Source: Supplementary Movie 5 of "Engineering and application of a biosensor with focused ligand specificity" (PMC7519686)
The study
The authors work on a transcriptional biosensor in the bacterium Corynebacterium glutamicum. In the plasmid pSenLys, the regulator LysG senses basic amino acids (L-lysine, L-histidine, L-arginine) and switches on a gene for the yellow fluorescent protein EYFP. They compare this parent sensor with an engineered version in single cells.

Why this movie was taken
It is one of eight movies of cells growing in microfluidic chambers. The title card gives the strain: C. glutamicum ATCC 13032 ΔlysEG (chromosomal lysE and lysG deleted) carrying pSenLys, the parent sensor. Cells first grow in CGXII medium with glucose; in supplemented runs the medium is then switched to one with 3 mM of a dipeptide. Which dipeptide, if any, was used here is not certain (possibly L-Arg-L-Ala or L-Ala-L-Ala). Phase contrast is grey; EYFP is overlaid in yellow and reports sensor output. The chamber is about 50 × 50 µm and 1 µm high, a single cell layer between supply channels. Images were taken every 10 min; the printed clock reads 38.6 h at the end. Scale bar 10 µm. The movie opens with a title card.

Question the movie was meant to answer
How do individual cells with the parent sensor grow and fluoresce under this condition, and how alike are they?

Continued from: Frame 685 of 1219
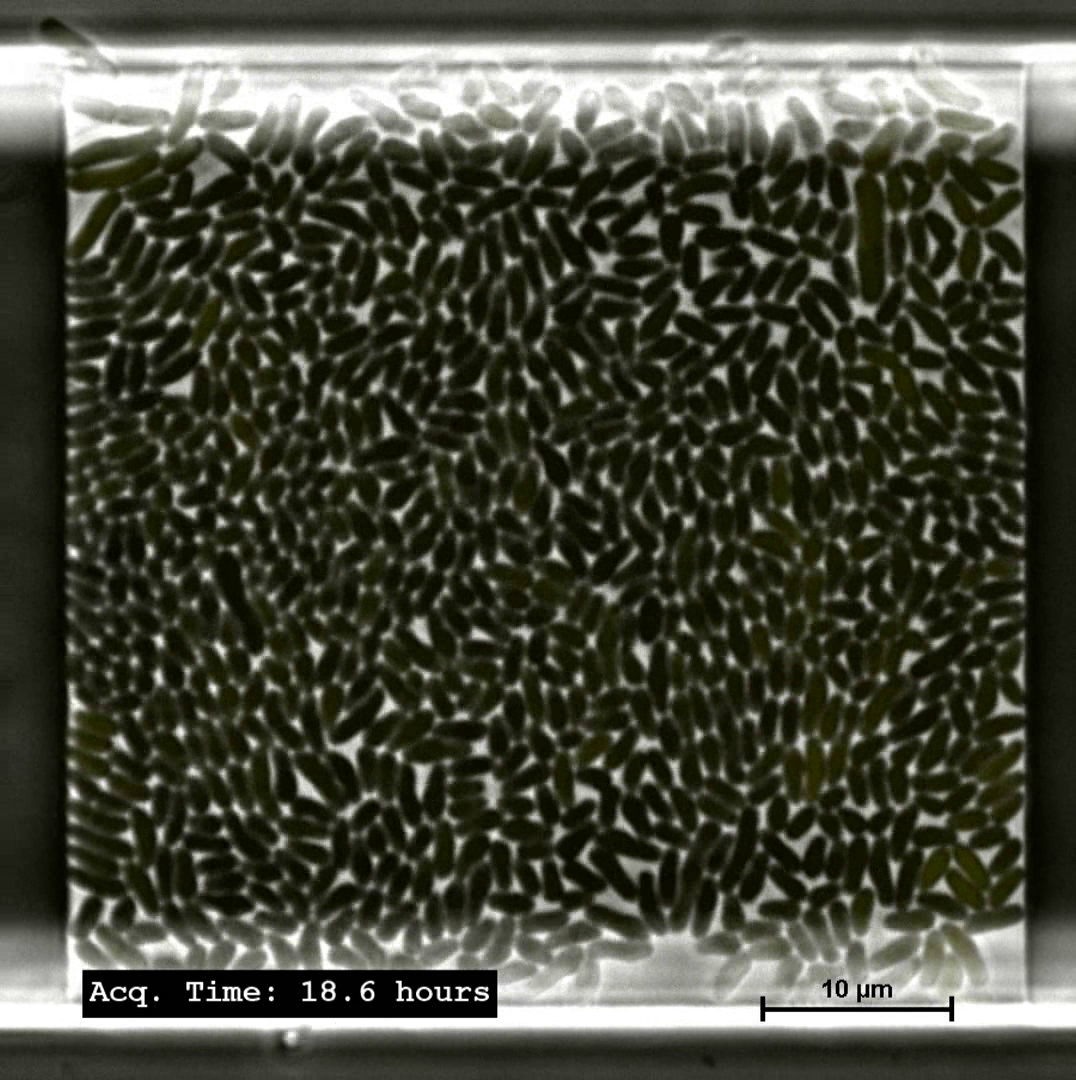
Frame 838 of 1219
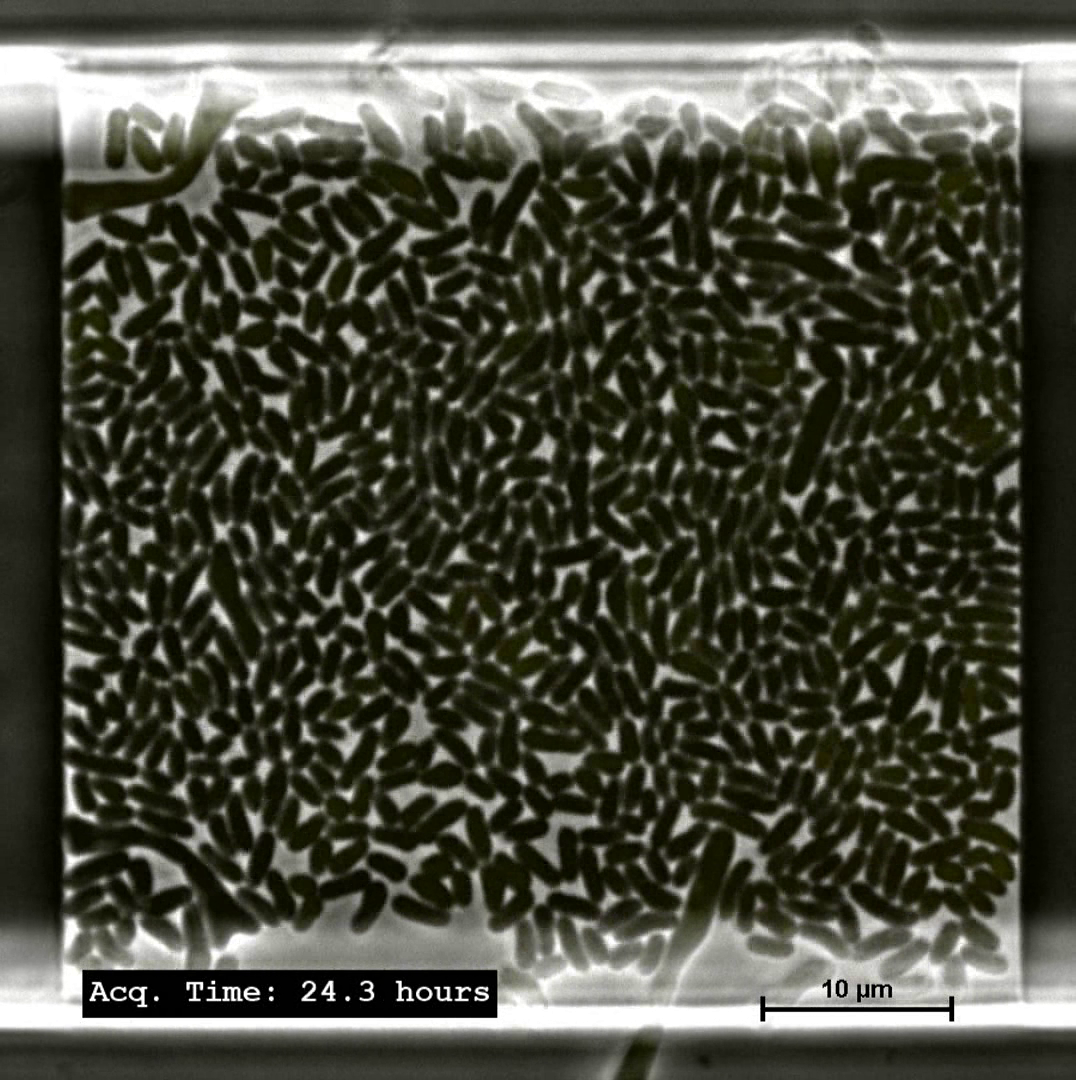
The cells' low EYFP output reaches a plateau and does not grow into a strong response. The median stays near its 18.6 h value 9.5 h after the switch, and almost every cell remains above its pre-switch level, so synthesis now roughly balances dilution. A small group near one corner is stronger, peaking at about 20.3 to 20.9 h, but drifts to the channel mouth and is mostly gone by 22 to 23 h; other bright patches also come and go. These outliers are probably lineages, ended by washout or dilution.

The long cell I followed reaches about 9 µm by 21.6 h and moves inward. It then bends sharply at mid-length at about 22.6 h, and the two halves separate, a delayed snapping division. Its EYFP falls towards the level of its neighbours, probably diluted by this growth.

Rods now fill more of the interior. A few cells, however, become thick filaments, some roughly 10 µm and reaching into the channels, probably because elongation outruns division. The old waisted cell lengthens only from about 5 to 6 µm without dividing. Most of these long cells are no brighter than ordinary rods, so blocked division does not itself raise LysG output.

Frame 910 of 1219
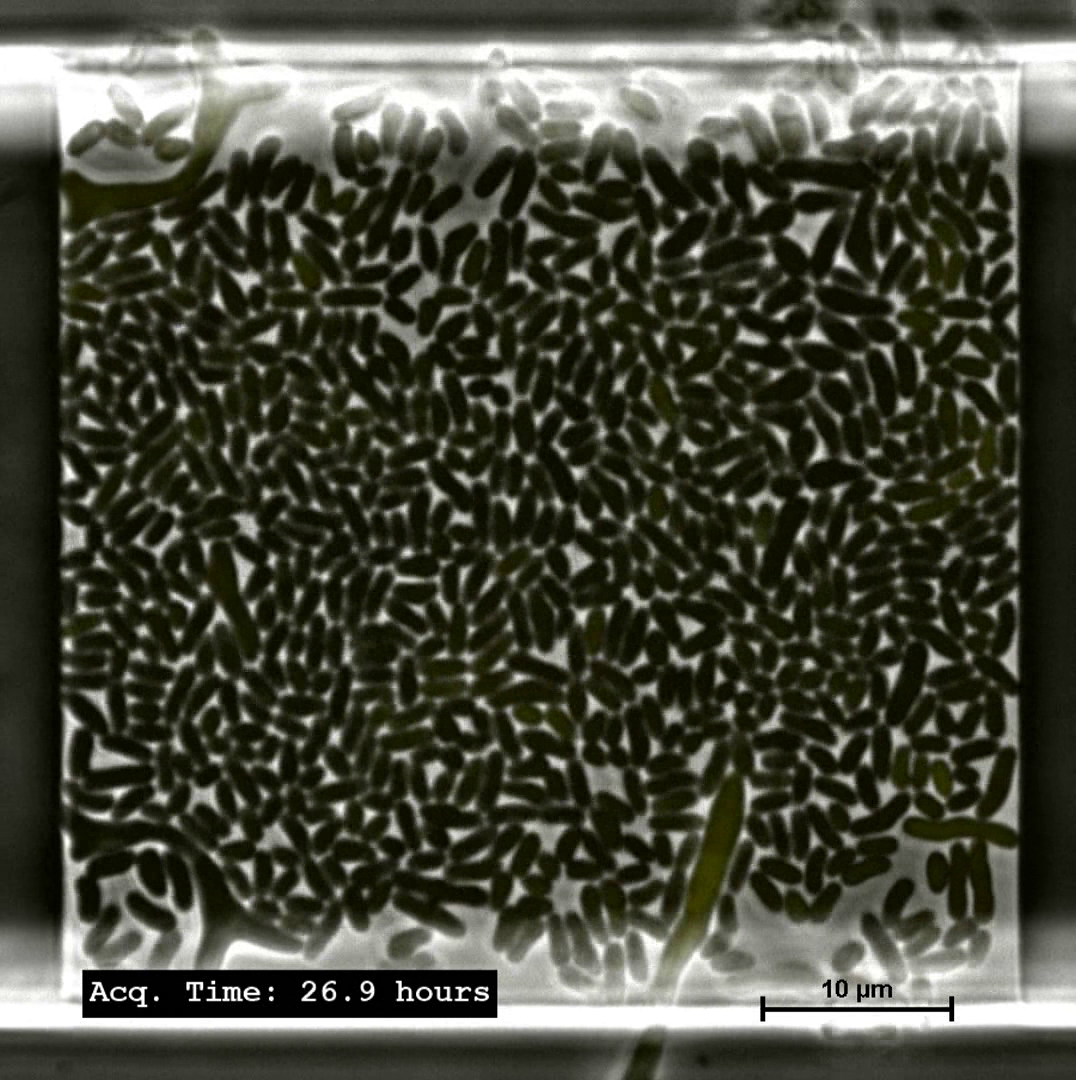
The sensor's strongest output now sits in cells that fail to divide, while ordinary rods hold the low common level 12 h after the switch. The filament reaching in from one channel gains EYFP gradually from about 25.6 h, most clearly by 26.9 h, as its inner tip extends 4 to 5 µm deeper. A second filament, emerging beside a side wall, is also fluorescent, and the one in the opposite corner is faintly so. This qualifies my remark that long cells are mostly no brighter than rods. Yet a thick filament with a forked end stays close to the level of its neighbours, so blocked division alone does not explain the signal. The bright cells may have disturbed amino acid pools, extra plasmid copies or a stress response; their greater thickness could also exaggerate EYFP.

A small group near one side wall is also above the common level, probably relatives, without spreading. Cells near the channels are lost and growth refills the gaps within roughly an hour, so dividing cells remain healthy. Ala-Ala still supports only weak, flat LysG output in the population as a whole.

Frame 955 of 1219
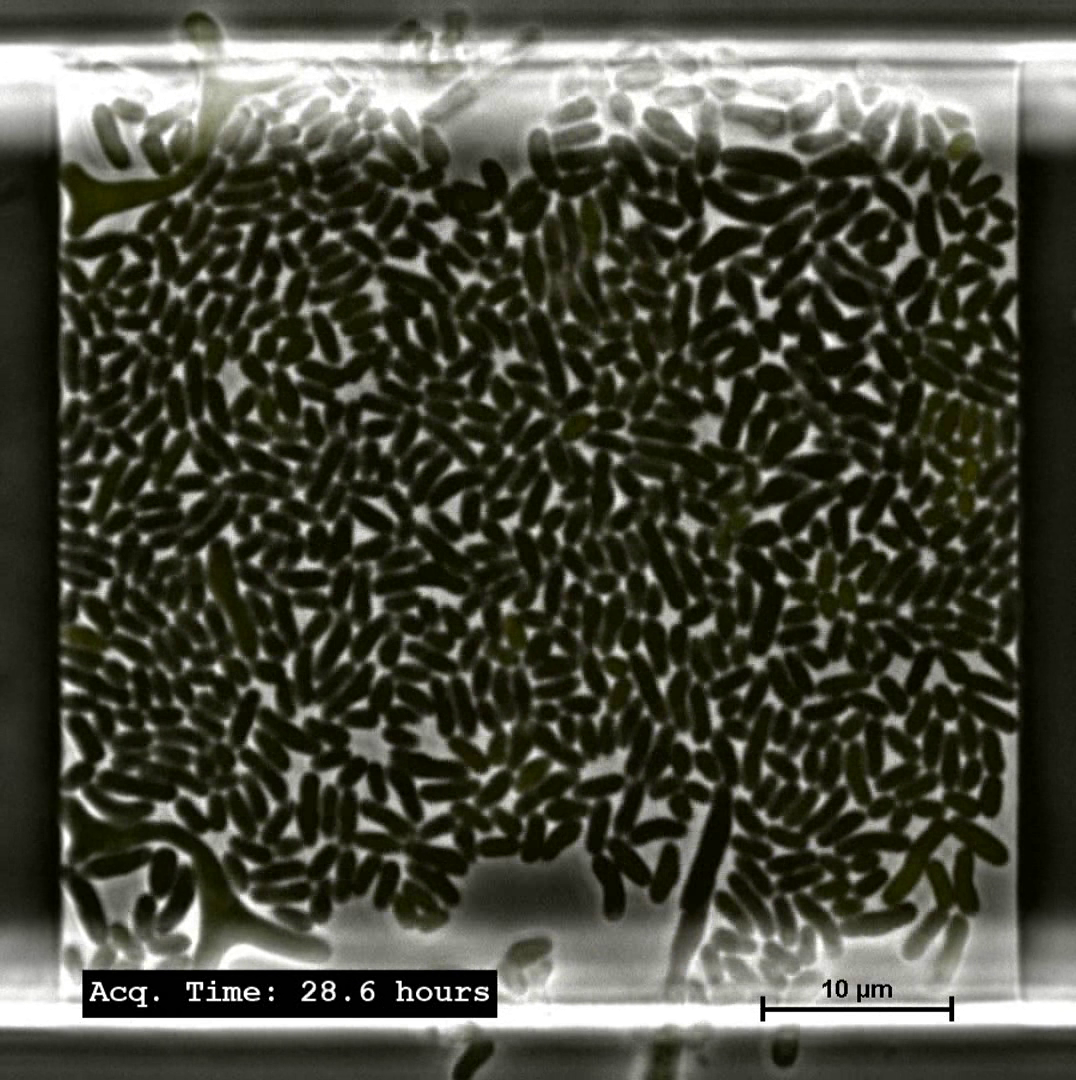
The brightest filament probably dies, so its high sensor output ends abruptly. It gains EYFP until 27.9 h, almost without lengthening, then loses most of it by 28.3 h; at 28.6 h it lies below its weakly fluorescent neighbours, near background. A protein as stable as EYFP should not vanish this way by dilution, and halting LysG-driven synthesis would leave existing EYFP behind. The likeliest cause is membrane failure that lets EYFP leak out; the filament also looks slimmer, as if it lost turgor, yet stays phase-dark rather than becoming an empty ghost. Its stretch in the channel was never as bright and keeps its weak signal, so a septum may have limited the failure to the inner part. Acidification quenching EYFP is an alternative. The preceding rise may reflect a failing cell's disturbed metabolism, or EYFP accumulating while growth no longer dilutes it.

The fluorescent filament by the side wall instead opens into a V by 28.6 h, a delayed snapping division. A small group by that wall keeps EYFP above the common level. Ordinary rods stay weakly fluorescent and largely refill a large gap within about an hour, so the population remains healthy.

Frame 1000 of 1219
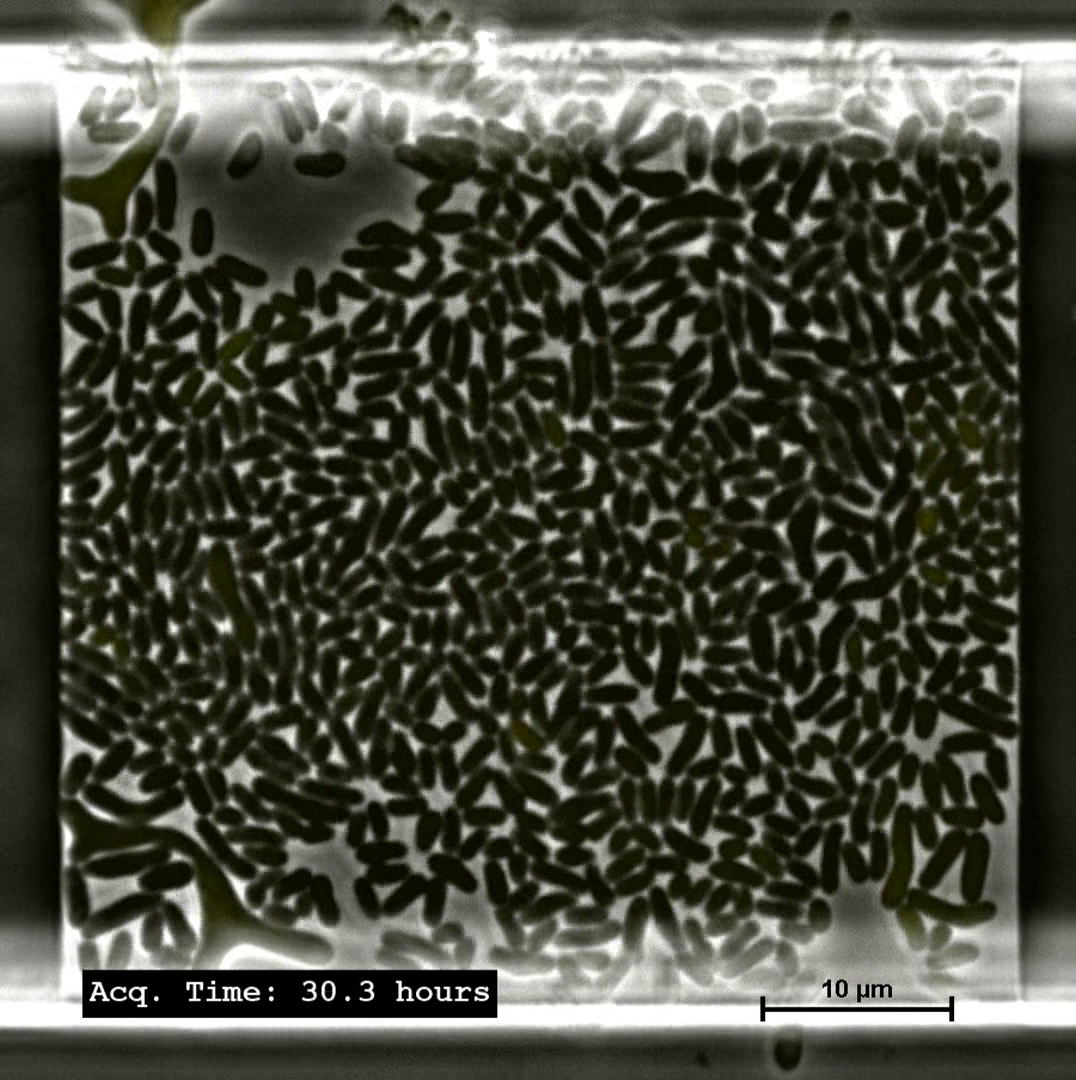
The failed filament is now cleared from the layer, which supports the death I inferred: it never regains EYFP, looks paler by 28.9 h, does not push inward, and is tilted by its neighbours until it is gone by 29.9 h. Growth of the surrounding rods and flow in the channel probably expelled it.

The branched filaments in two corners behave differently. One stays wedged with weak EYFP. The other shifts abruptly between 29.6 and 29.9 h, showing a thick fluorescent part in the channel, just as many neighbouring rods vanish and leave a gap about 14 µm wide. Flow pulling on the filament probably loosened those cells, though they may simply have been pushed out. The side-wall filament that snapped now lies as separate halves, and one appears to divide again by 29.6 h, so filamentation there was reversible.

Stronger EYFP persists in the small group by that wall and in one oval interior cell that shows no division over 1.7 h. The old waisted cell, formerly among the dimmest, now stands above its neighbours while staying about 6 µm long. A stable protein would build up this way where growth hardly dilutes it. The rest hold the low common level 15.5 h after the switch.

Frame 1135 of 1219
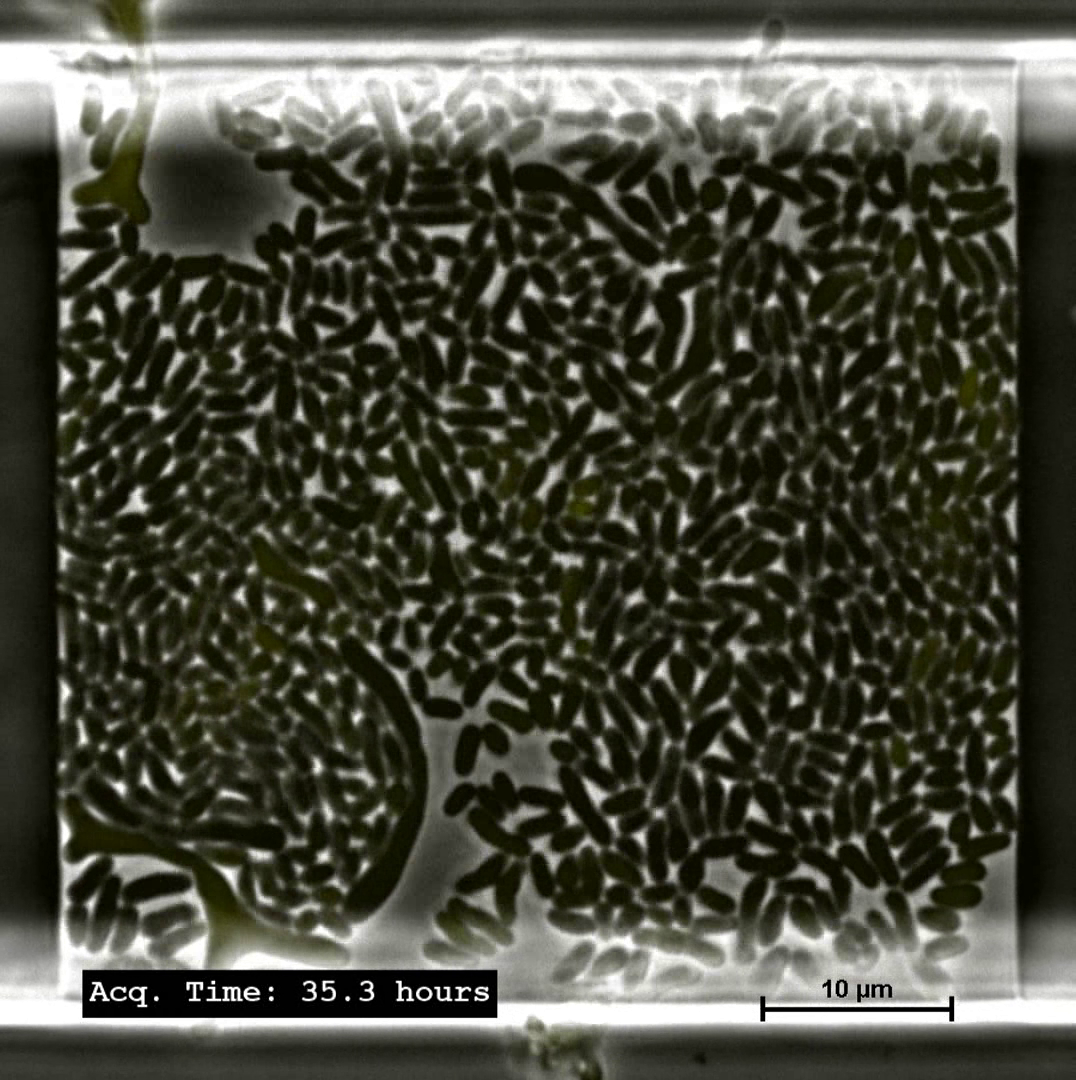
One cell in the lower interior is elongating without visible division, and its lengthening changes the layer around it. It forms a smooth filament of roughly 11 µm by 33.6 h and 16 µm by 35.3 h, so biomass synthesis continues while septation is probably blocked. By the end it bows away from a tightly packed pocket of thin cells, held between it, the wedged branched filament and the side wall. Growth of the trapped cells probably pushes it outward, and a gap opens on its far side as rods there are lost. The thin cells may be compressed or poorly supplied, though overlap could blur their outlines.

This growing filament is no brighter than ordinary rods, again separating failed division from raised LysG output. Both branched filaments keep EYFP with little change in shape, so they are probably barely growing. The old waisted cell, undivided since it was first noted at 10.5 h, rotates, stays 5 to 6 µm long and continues to brighten, which fits EYFP accumulating without dilution. Brighter patches persist in the pocket and by the opposite wall. Rods elsewhere refill gaps and hold the low common level 20 h after Ala-Ala, so there is no strong general induction.

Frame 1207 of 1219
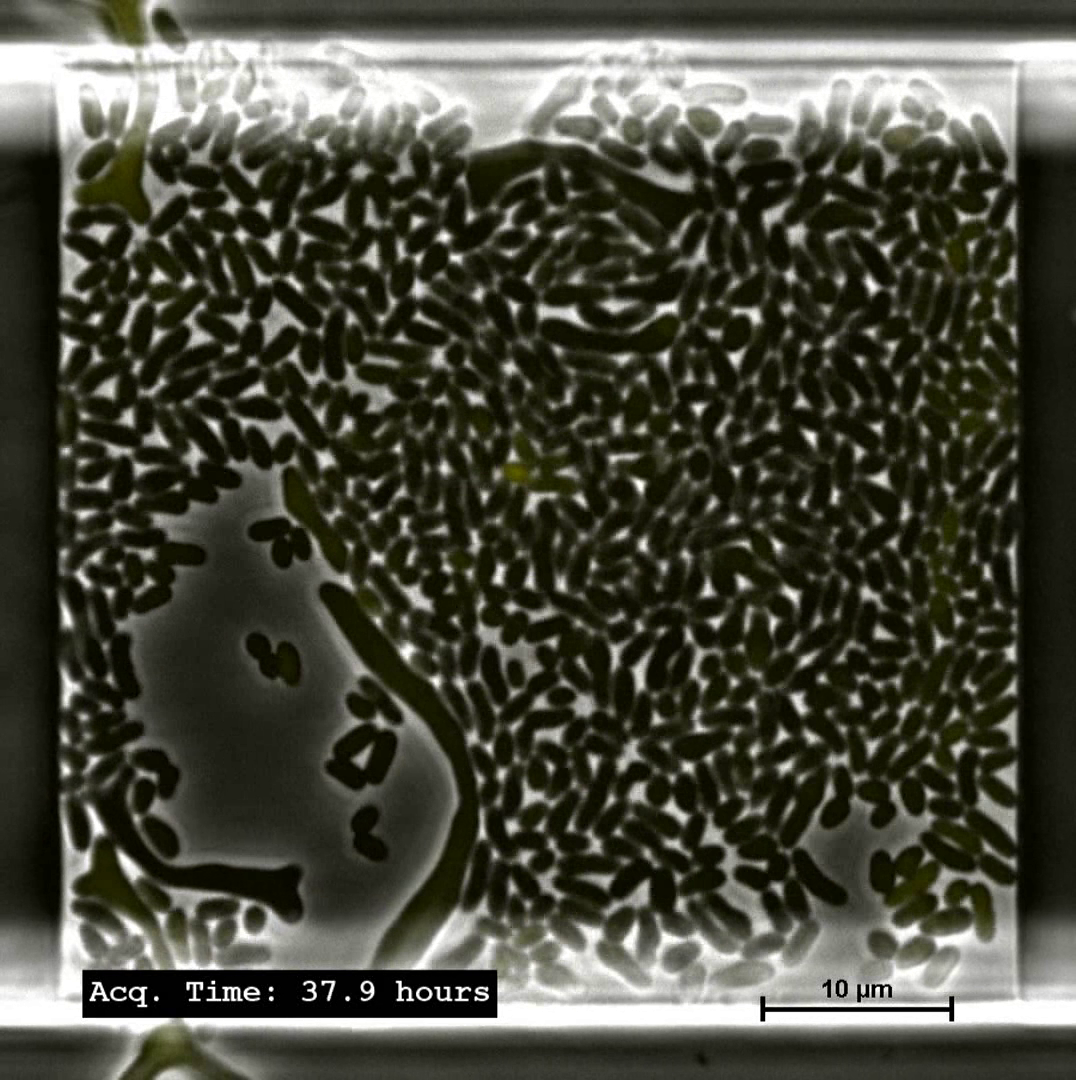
The pocket of trapped cells empties in one event, releasing growth pressure that had built up behind the filaments. From 35.3 to 37.3 h the pocket stays packed with thin, blurred cells while the bowed filament lengthens from about 16 to more than 20 µm. Most of them vanish within 20 min, by 37.6 h, and the hole measures roughly 17 by 25 µm at 37.9 h. The wedged branched filament now points into the channel instead of across the mouth, so this gate probably gave way and cells were pushed or flushed out. Survivors in the hole are sharply outlined short cells, which favours reversible squeezing or overlap over lasting thinning.

A similar pocket of thin cells is forming beneath a filament at the other channel, which has grown from about 8 to 12 µm.

Most of the pocket's brighter EYFP cells left with it. One small interior cell of about 1 µm has become the brightest rod-sized cell and does not visibly grow, while cells touching it are weakly brighter than the rest, so they are probably a small lineage. The long filament is only weakly fluorescent. After 23 h of Ala-Ala the typical cell keeps the same low output, with outliers reshaped by growth arrest and such losses.

